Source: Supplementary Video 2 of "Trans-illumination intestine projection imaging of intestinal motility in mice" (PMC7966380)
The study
The authors build a near-infrared imaging system, TIP, to film the intestine non-invasively in mice that are awake and moving freely, and also use it on anesthetized mice.

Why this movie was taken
It belongs to a set filmed at different times after gavage; this one is 70 min after. The animal is a six-month-old female ND4 Swiss Webster mouse, fasted for 24 h, with belly and back shaved, given 200 µL of BNc micelles, a non-nutritious absorbing dye. An 808 nm laser spot that tracks the mouse lights it from the back, and a camera below the platform records the light that passes through. It is a single grayscale 2D projection: dye-filled intestine absorbs the light and appears dark; tissue without dye that is well lit appears bright; poorly lit areas are also dark. Frames were probably registered to the body, cropped and contrast-enhanced, but this is not stated for the file. Single-color imaging was at 15 frames per second; the movie's playback rate is not stated. No clock or scale bar is printed.

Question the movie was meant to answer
How does the dye-filled intestine change in shape, position and darkness over time in an awake mouse at this stage after gavage?

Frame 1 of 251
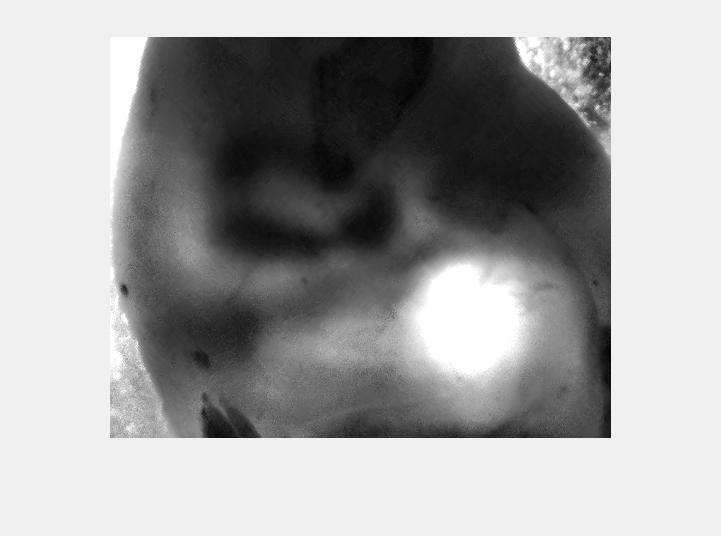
The mouse's gut is a muscular tube that mixes its contents and moves them toward the anus. Interstitial cells of Cajal pace slow waves in the smooth muscle, while enteric neurons decide which waves become contractions. Local squeezing and relaxing shuttles content back and forth (segmentation), whereas contraction behind a bolus with relaxation ahead drives it onward (peristalsis). In fasted rodents, activity also comes in recurring bursts, the migrating motor complexes; with a non-nutritious dye after 24 h without food, that pattern may persist here. The BNc dye marks the lumen, so the movie tests how its contents are redistributed by wall movements in an awake animal.

At 70 min, dye remains concentrated in part of the bowel: a bent, loop-like dark segment in the mid-abdomen holds two dense pools joined by a narrower, slightly paler stretch, around a lighter center. That neck could be a contraction, but a bend or overlapping loops would look similar in projection. A fainter patch near the flank may be a deeper or less filled loop. From known mouse transit, this is probably distal small intestine, perhaps cecum, though the image cannot settle it. The broad dark area beyond the loop may be poorly lit tissue rather than dye. One frame cannot show motility.

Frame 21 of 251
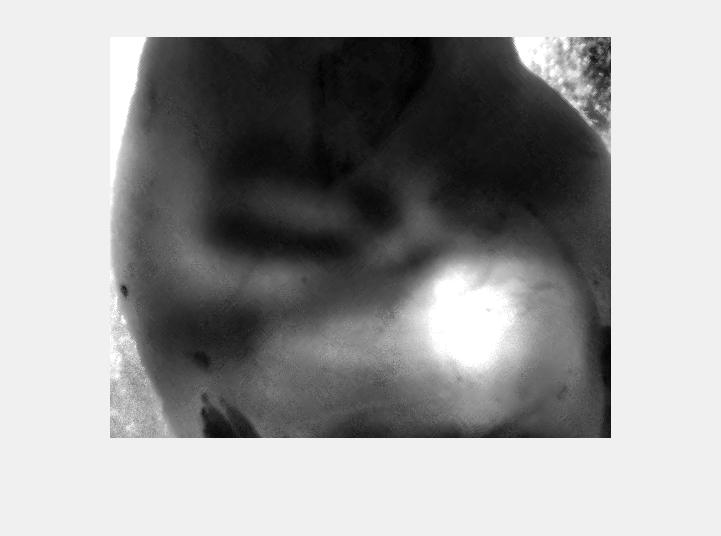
The gut wall is working a dye-filled segment back and forth, in a pattern that suggests segmentation-like mixing more than steady transport. The neck between the two pools fills, and two squeezes then appear together: a waist farther toward the flank, and a narrowing of the upright bend that pulls its outer edge inward and opens a bright wedge beside it. Both relax as the original neck returns and the pools separate again, and the neck then refills as the flankward waist briefly comes back. By now the lower limb is one continuous dark band, and the corner where it meets the bend has been squeezed pale. Skin marks and the body outline barely move, so whole-body motion does not explain this.

Alternating constriction sites are what slow-wave-paced circular muscle would produce, as one ring relaxes while its neighbours contract. That makes a fixed bend a poorer explanation for the neck, though loops sliding in projection could still contribute. A small dark patch beside the laser spot darkens as the corner pales, probably a neighbouring loop filling or shifting. The bright spot's shrinkage suggests altered illumination or overlying absorption, so darkness alone cannot measure dye here. No net transport is established, and without a known playback rate, neither is the rhythm's frequency.

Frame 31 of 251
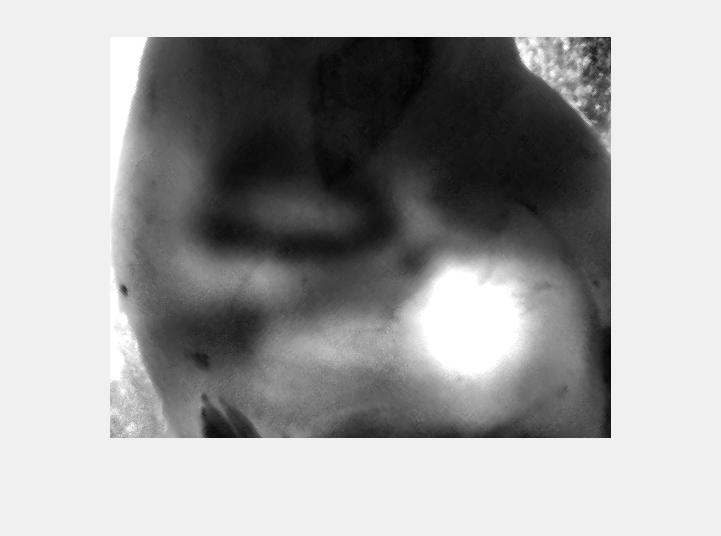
The gut wall completes another squeeze-and-release close to the earlier neck, which strengthens the case for rhythmic segmentation. The paler corner at the bend fills first as a waist forms in the lower limb. That waist then tightens until the limb is split into two dense pools, as if a ring of circular muscle were pushing dye to both sides. The upright bend narrows a little while the waist is tight. Both then relax and dye flows back in, leaving the limb and bend as one continuous, fairly even dark band. The waist forms slightly nearer the flank than the original neck while the skin marks stay put, so a local, slow-wave-paced contraction fits better than sliding loops.

As the waist opens, the flank end of the dye moves a short step toward the body wall and the tissue there darkens, so some dye was probably pushed that way, or the loop's end shifted. The small loop beside the laser spot condenses into a compact dark patch as the limb refills, possibly from its own contraction. The tight waist comes about 14 frames after the previous tight neck; at 15 frames per second that would be about 64 per minute, faster than the roughly 40 per minute reported for awake mice (PMC7817771), so the true frame interval may be longer.

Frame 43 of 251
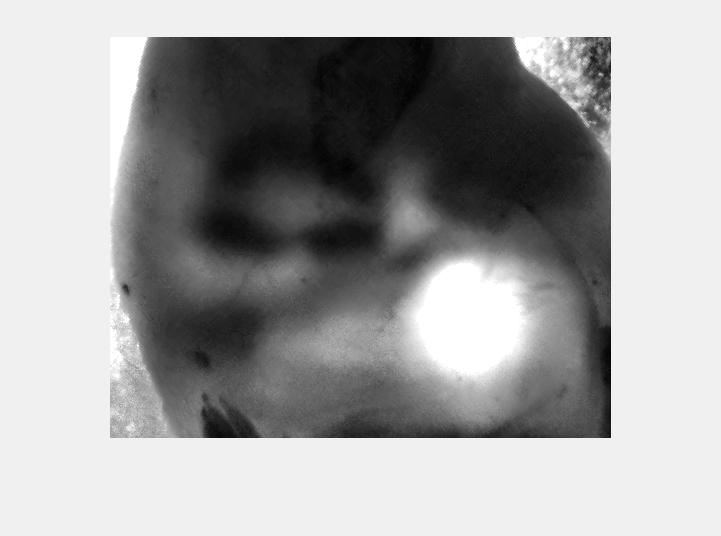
The circular muscle squeezes the loop at alternating sites, passing dye back and forth between neighbouring stretches. A waist first divides the lower limb, then a second gap opens where the limb meets the bend, briefly isolating a pool between two narrowings. The waist relaxes and the limb refills while the corner stays pale. That gap then refills as the limb is pinched again, ending in two dense pools joined by a thin neck. This out-of-phase pattern is what segmentation predicts, and the still skin marks argue against body movement.

The later neck forms between the two earlier narrowings, where the central pool had just been held, so a ring now closes on bowel that was relaxed half a cycle before. That is exchange between neighbouring sites, although a short travelling wave stepping from one site to the next would need to be excluded. As the neck tightens, the upright bend is squeezed too: its outer edge is pulled inward and a brighter wedge opens beside it. Some dye may have left the bend, but net transport remains unproven.

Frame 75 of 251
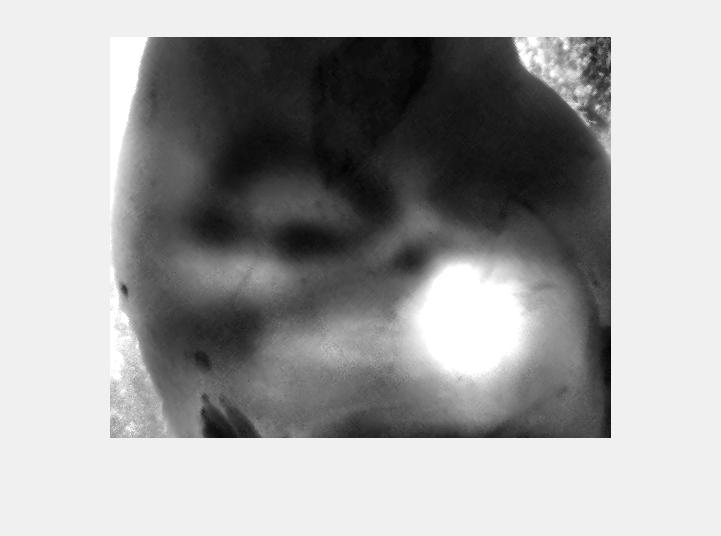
The bowel keeps shuttling dye between the lower limb and the bend, now in a repeating order. The limb's neck opens into a continuous band, dye extends around the bend, and the bend pales as a waist splits the limb nearer the flank. The limb rejoins, the bend refills, a neck tightens beside it, and the waist then returns. Circular muscle relaxing at one site while contracting at another would explain this, with still skin marks arguing against body movement.

The small loop beside the laser spot is dark when the lower corner of the bend is pale and faint when that corner is full. Dye may pass between them, but a swelling corner could also displace or reshape a neighbouring loop.

The final waist lies nearer the flank than the preceding neck near the bend, closing on the limb pool that the neck had held. The flankward waist returns after about 16 frames, close to the interval seen earlier. The flank end of the dye has also crept toward the body wall over these cycles, so the mixing now works a slightly longer stretch, although dye still returns to every region and net transport is not demonstrated.

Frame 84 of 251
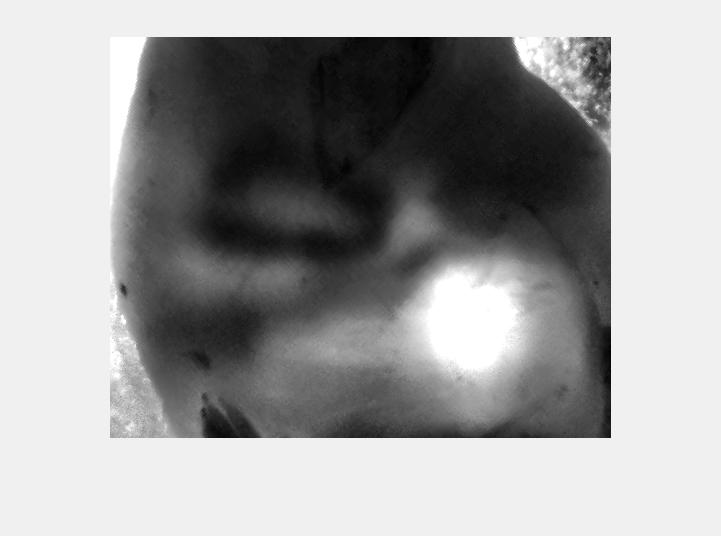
The bowel wall relaxes along the lower limb and lets its separated pools rejoin, in the same order as the last cycle. The waist nearer the flank holds at first, then fills in place. Only afterward does the pale gap between limb and bend close, leaving one dark, fairly even band around the corner. The dense central pool loses its sharp ends as its dye spreads, as expected when circular muscle relaxes and luminal pressure evens out. Opening from the flank side toward the bend would suit a short travelling relaxation, but two rings out of phase would look similar.

The small loop beside the laser spot changes from a compact patch to a thin, faint oblique band as the corner fills, repeating their reciprocal pattern without proving exchange.

The bright wedge outside the bend grows at the end because the upright part of the bend is starting to narrow while the corner below it is still filling: its outer edge has begun to draw in. The wedge therefore still reads as a sign of bend contraction, and the bend should be treated as two sites, corner and upright part, that contract at different times. Net transport is still not shown.

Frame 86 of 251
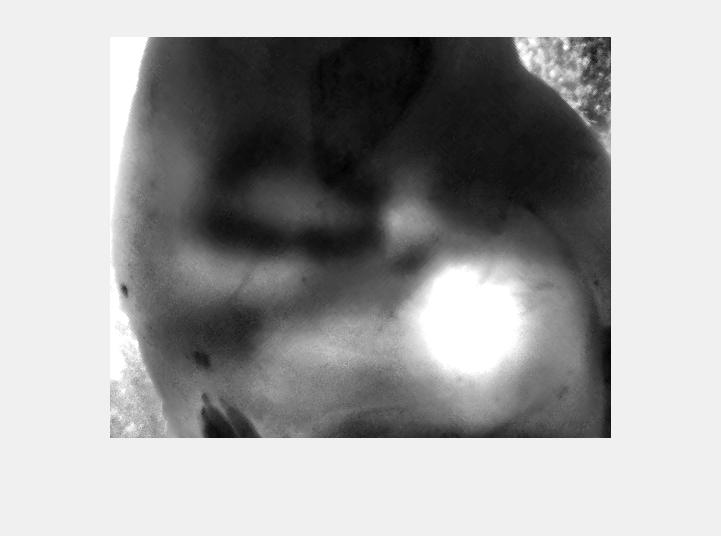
The circular muscle squeezes the upright part of the bend soon after the lower limb refilled. Over these two frames the bend pales and its outer edge is pulled inward, while the bright wedge beside it sharpens. At the same time a shallow waist persists near the middle of the limb, partly dividing the band into a flank-side pool and a denser pool toward the bend. The lumen is still open there, since dark dye bridges the narrowing. Two rings contracting together with a relaxed, dye-filled corner between them would fit the segmentation seen so far, and the nearly still skin marks make body movement an unlikely cause.

The small loop beside the laser spot thickens from a faint oblique band into a darker patch although the corner is still full, so this change does not fit their reciprocal pattern, and a neighbouring loop being reshaped remains possible.

Much of the abdomen brightens along with the laser spot, which points to changed illumination, so the paler surrounding tissue should not be read as dye leaving. Net transport is still not shown.

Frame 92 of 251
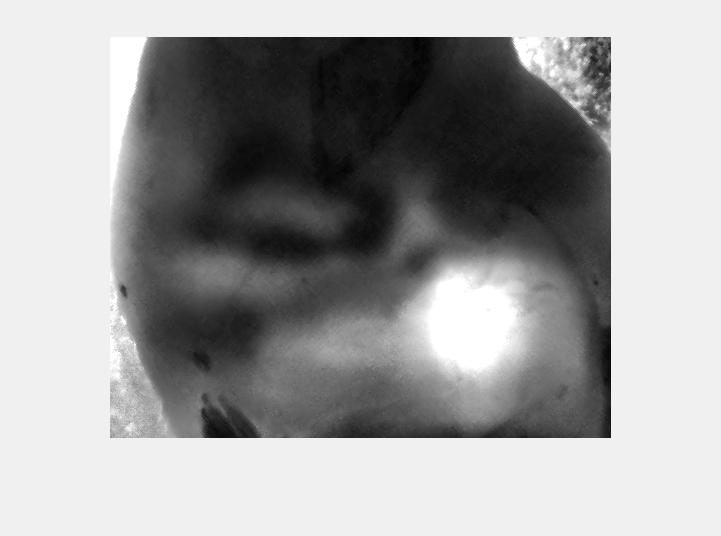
The bowel wall releases the upright bend and squeezes the limb near its flank end, pushing dye to both sides of the new ring. The shallow mid-limb waist fills almost at once, so that contraction was weak. A paling then develops in the flank part of the limb; dye gathers in mid-limb on one side of it, while on the other side the dye's end darkens and extends toward the body wall. The bend meanwhile refills and its outer edge expands as the bright wedge narrows. Only late does a new neck form beside the bend, separating the central pool from the filled corner.

Circular muscle closing a ring near the flank end while the bend relaxes would produce this sequence. Because dye moves both ways from the ring, this is segmental division rather than a directed push along the limb. Which side lies toward the anus is unknown, and dye may return, so net transport remains unproven.

The small loop beside the laser spot stays fairly faint once the corner is full, as in earlier cycles, although late dimming of the light makes it look darker.

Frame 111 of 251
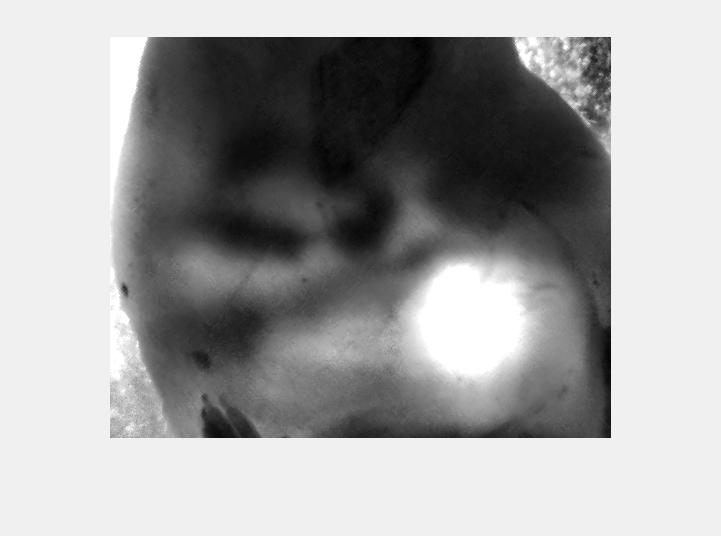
The bowel returns dye toward the flank end, then repeats its exchange between limb and bend. The neck beside the bend first persists while the flank end darkens. It then opens as a waist forms farther toward the flank and deepens. With that waist present, the upright bend pales, leaving a central pool between two narrowings. The limb then rejoins, the bend refills, and a neck tightens again beside it, while the band's flank end is squeezed paler.

The narrowings come in pairs, about a loop-limb apart, and the next ring closes between them where the pool had been held. Alternating sites that contract half a cycle apart explain this most simply. Read as a wave it could run from bend to flank or from flank to bend equally well, so the order alone does not show a travelling contraction. In other work, segmentation is made of stationary or very short-distance contractions (PMC3989585). The return to a similar state after about 16 frames supports the longer cycle.

The small loop beside the laser spot is somewhat darker while the bend and corner are pale and fades as they refill, so the reciprocal pattern regains support. Mixing is clear; net transport is not.

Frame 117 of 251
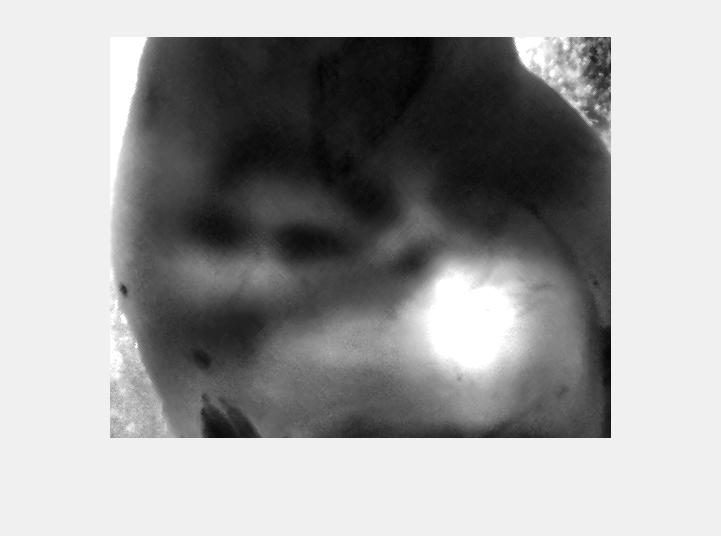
The circular muscle swaps its contracted and relaxed sites, the clearest sign of segmentation so far. The neck beside the bend relaxes first and fills with dye. As it opens, a new ring tightens through what had been the continuous band of the lower limb, and the lower corner of the bend then pales. A dense central pool now sits about where the neck was, with narrowings on either side where dye was packed before. The pool was probably built from dye squeezed out of both neighbours, so contents are divided and recombined rather than simply pushed along. Most of the switch takes only two or three frames; the pools then mainly sharpen and separate.

The two new rings close on opposite sides of the old neck almost together. A single travelling contraction would leave the neck in one direction only, so an exchange between alternating rings is the better explanation. The small loop beside the laser spot again condenses as the corner pales, although late dimming of the light exaggerates its darkness. Net transport is still not shown.

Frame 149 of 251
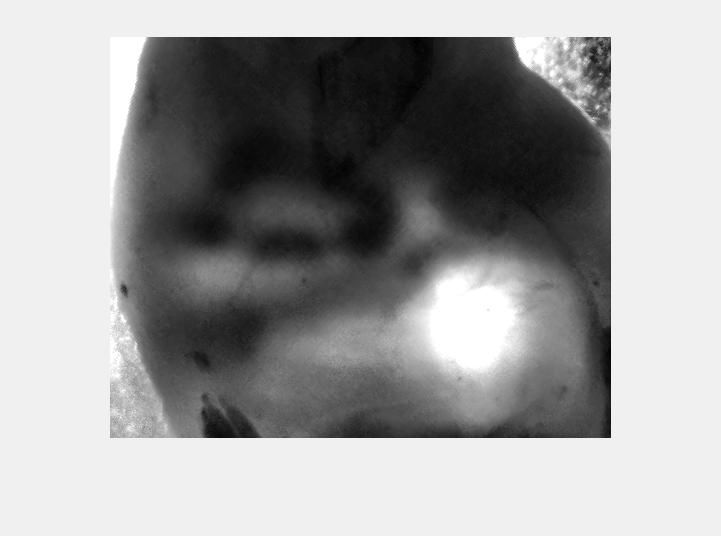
The bowel wall keeps dividing and recombining its contents through two more rounds, and the bend takes part in both. The limb first rejoins and dye spreads around the corner. A neck tightens beside the bend, then opens as a waist forms nearer the flank while the corner pales only slightly. The limb refills, and a narrowing then forms in mid-limb together with a strong squeeze of the upright bend, which draws its outer edge inward and opens the bright wedge beside it. The bend refills last, and three pools finally lie in the flank end, mid-limb and bend.

The dark bend in the last frame is therefore the relaxed phase after a vigorous contraction, with rings now closed on both sides of the mid-limb pool. The division of the limb recurs about every 16 frames, consistent with slow-wave-paced rings.

The flank and central pools end slightly nearer the flank while the skin marks stay put, and the dye's end has crept farther toward the body wall, so the constriction sites, or the bowel itself, have shifted. The small loop beside the laser spot is compact in two phases, first while the corner is pale and again when the waist returns with a full corner, so the reciprocal pattern is a tendency rather than a rule.

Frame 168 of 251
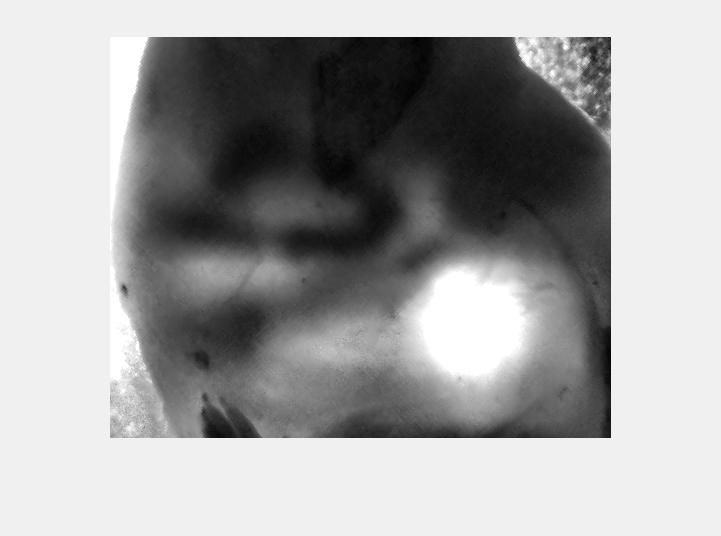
The circular muscle runs through the exchange again, and the bend contracts as in the earlier rounds. The flank and central pools merge while the neck beside the bend persists. That neck then opens as a waist forms nearer the flank, where the central pool had been, so the new ring probably pushes dye to both sides. Next the limb partly rejoins as the lower bend narrows and pales. The bend refills, its neck tightens, and the waist finally returns, leaving a dark flank band separated from a continuous limb and bend.

The neck and the waist each recur after about 15 frames, half a cycle out of step with each other, as expected when neighbouring rings share one pacing rhythm.

The main lasting change is at the flank. Around the time the bend is squeezed, the dye's flank end moves quickly toward the body wall and stays there, lengthening the band. Contractions may have pushed dye into a stretch that was emptier before, or the loop itself may have swung outward; the projection cannot tell them apart. Within the limb and bend dye returns to all regions, which again indicates mixing.

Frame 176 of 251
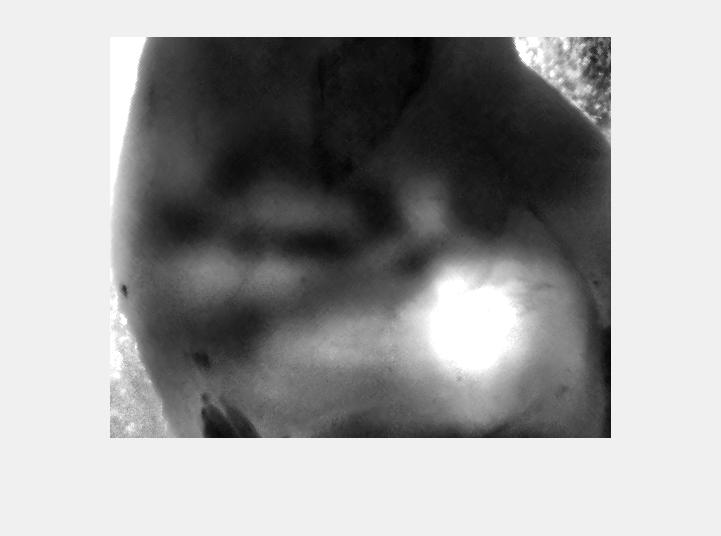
The circular muscle now closes the lower bend while the mid-limb waist is still shut, trapping a dense central pool between two narrowings. The pale gap at the bend opens within two or three frames, as the neighbouring pool becomes shorter and more compact. The waist then relaxes: its pale gap fills, and the central pool lengthens into a thinner band reaching toward the flank, as expected if dye under pressure enters the newly opened lumen. The bend stays narrowed, which would limit backflow.

The flank pool meanwhile condenses and remains partly separated from this band, because a second narrowing has formed nearer the flank. The waist and the bend narrowing overlap in time and neither visibly slides along the bowel, so alternating rings explain the sequence better than a short propagating contraction, and earlier spreads like this reversed.

The small loop beside the laser spot condenses as the corner of the bend pales, again matching the reciprocal pattern, although late dimming exaggerates its darkness. Net transport is still not shown.

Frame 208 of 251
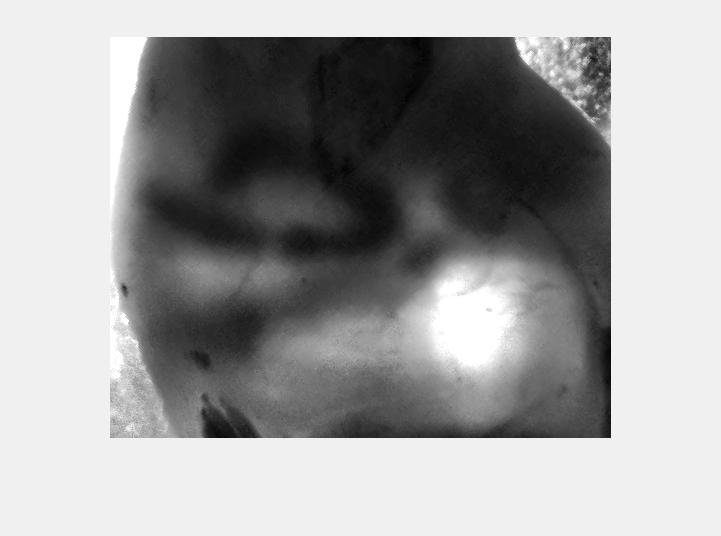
The bowel runs two nearly matching rounds of the same exchange, which is what repeated slow-wave-paced contraction would look like. Twice, a mid-limb waist separates a flank band from a pool beside the narrowed bend. A neck then forms next to the bend while the bend swells into a dense round pool. Finally the neck fills, leaving the limb and bend joined and a waist farther toward the flank. Circular muscle closing and reopening at these sites explains this, with the skin marks still.

Each state returns after about 14 to 16 frames. At 15 frames per second that would be about 56 to 64 per minute, roughly one and a half times the 40 per minute reported for proximal bowel in awake mice (PMC7817771), so either this bowel is unusually fast or the file plays faster than life.

The flank band becomes longer and more continuous, suggesting more dye there or a shifted loop, but not proving net transport. The small loop beside the laser spot stays visible and becomes darker at the end while the bend is full, which weakens the reciprocal pattern.

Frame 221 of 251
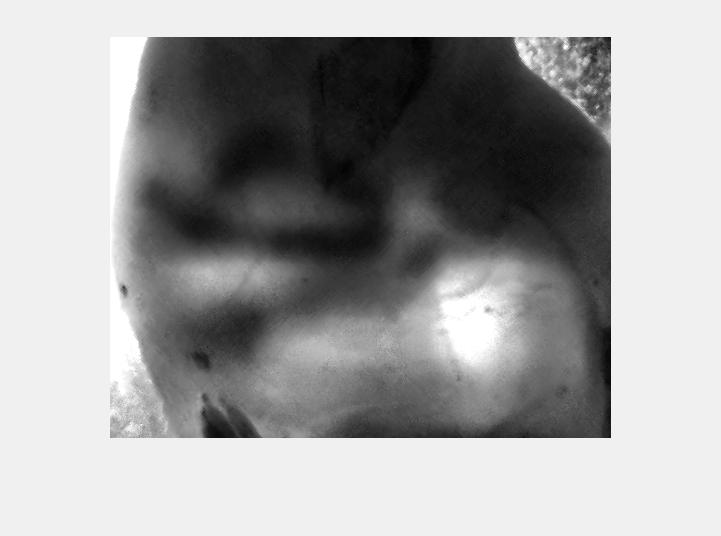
The circular muscle takes the loop through another round of the same exchange. A ring first closes nearer the flank as the mid-limb one opens: the flank band shortens into a separate pool, while the central pool stretches into a thin band across the site that had been pinched. This is what relaxation at the old ring and contraction of a neighbouring one would produce. Within about two frames the flank gap partly fills and a neck appears in mid-limb, leaving the dye in the corner as a dense pool. That neck then opens, leaving limb and corner as one thick band, with a waist again toward the flank.

The flank band ends shorter and thicker, so the longer band I noted last time was probably a passing phase rather than lasting accumulation. The upright bend is squeezed as the corner fills, drawing its outer edge inward and brightening the wedge beside it, as in earlier rounds. A late shift of the laser spot then dims the wedge, so its final darkness does not mean the bend has refilled. The small loop beside the laser spot persists throughout while the corner stays mostly full, further weakening the reciprocal pattern. Mixing continues without demonstrated net transport.

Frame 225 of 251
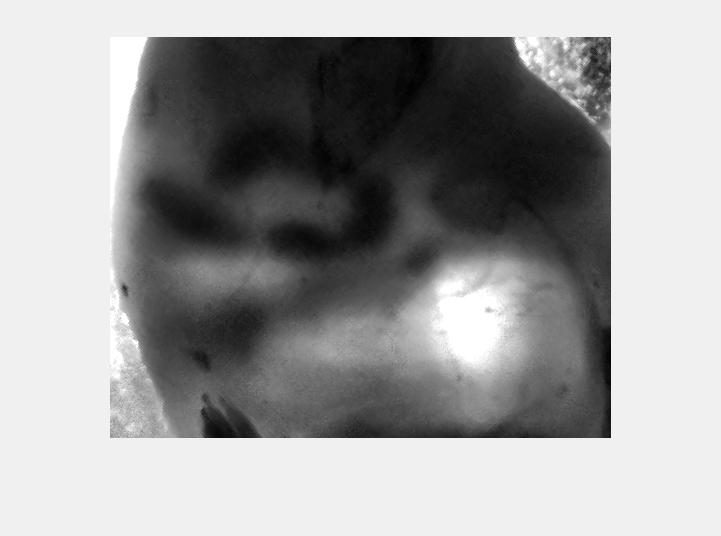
The circular muscle tightens the waist toward the flank while the upright bend relaxes and refills. As the waist closes, the flank band thickens and lengthens right up to it, and the dye on its other side shortens into a compact, dense central pool; the ring therefore displaces dye both ways. The upright part of the bend becomes a distinct dark arc and its outer edge moves back out, which shows that its last squeeze has ended.

A slight narrowing also begins at the lower corner, where the paler center of the loop pushes in between the central pool and the arc. A dark bridge still links them, so the wall there has only started to draw in. A waist on one side and a shallow corner narrowing on the other would trap the central pool again, as in earlier rounds, and with the skin marks still this fits segmentation.

The small loop beside the laser spot becomes more compact, but the moving laser spot may sharpen it. Net transport is still not shown.

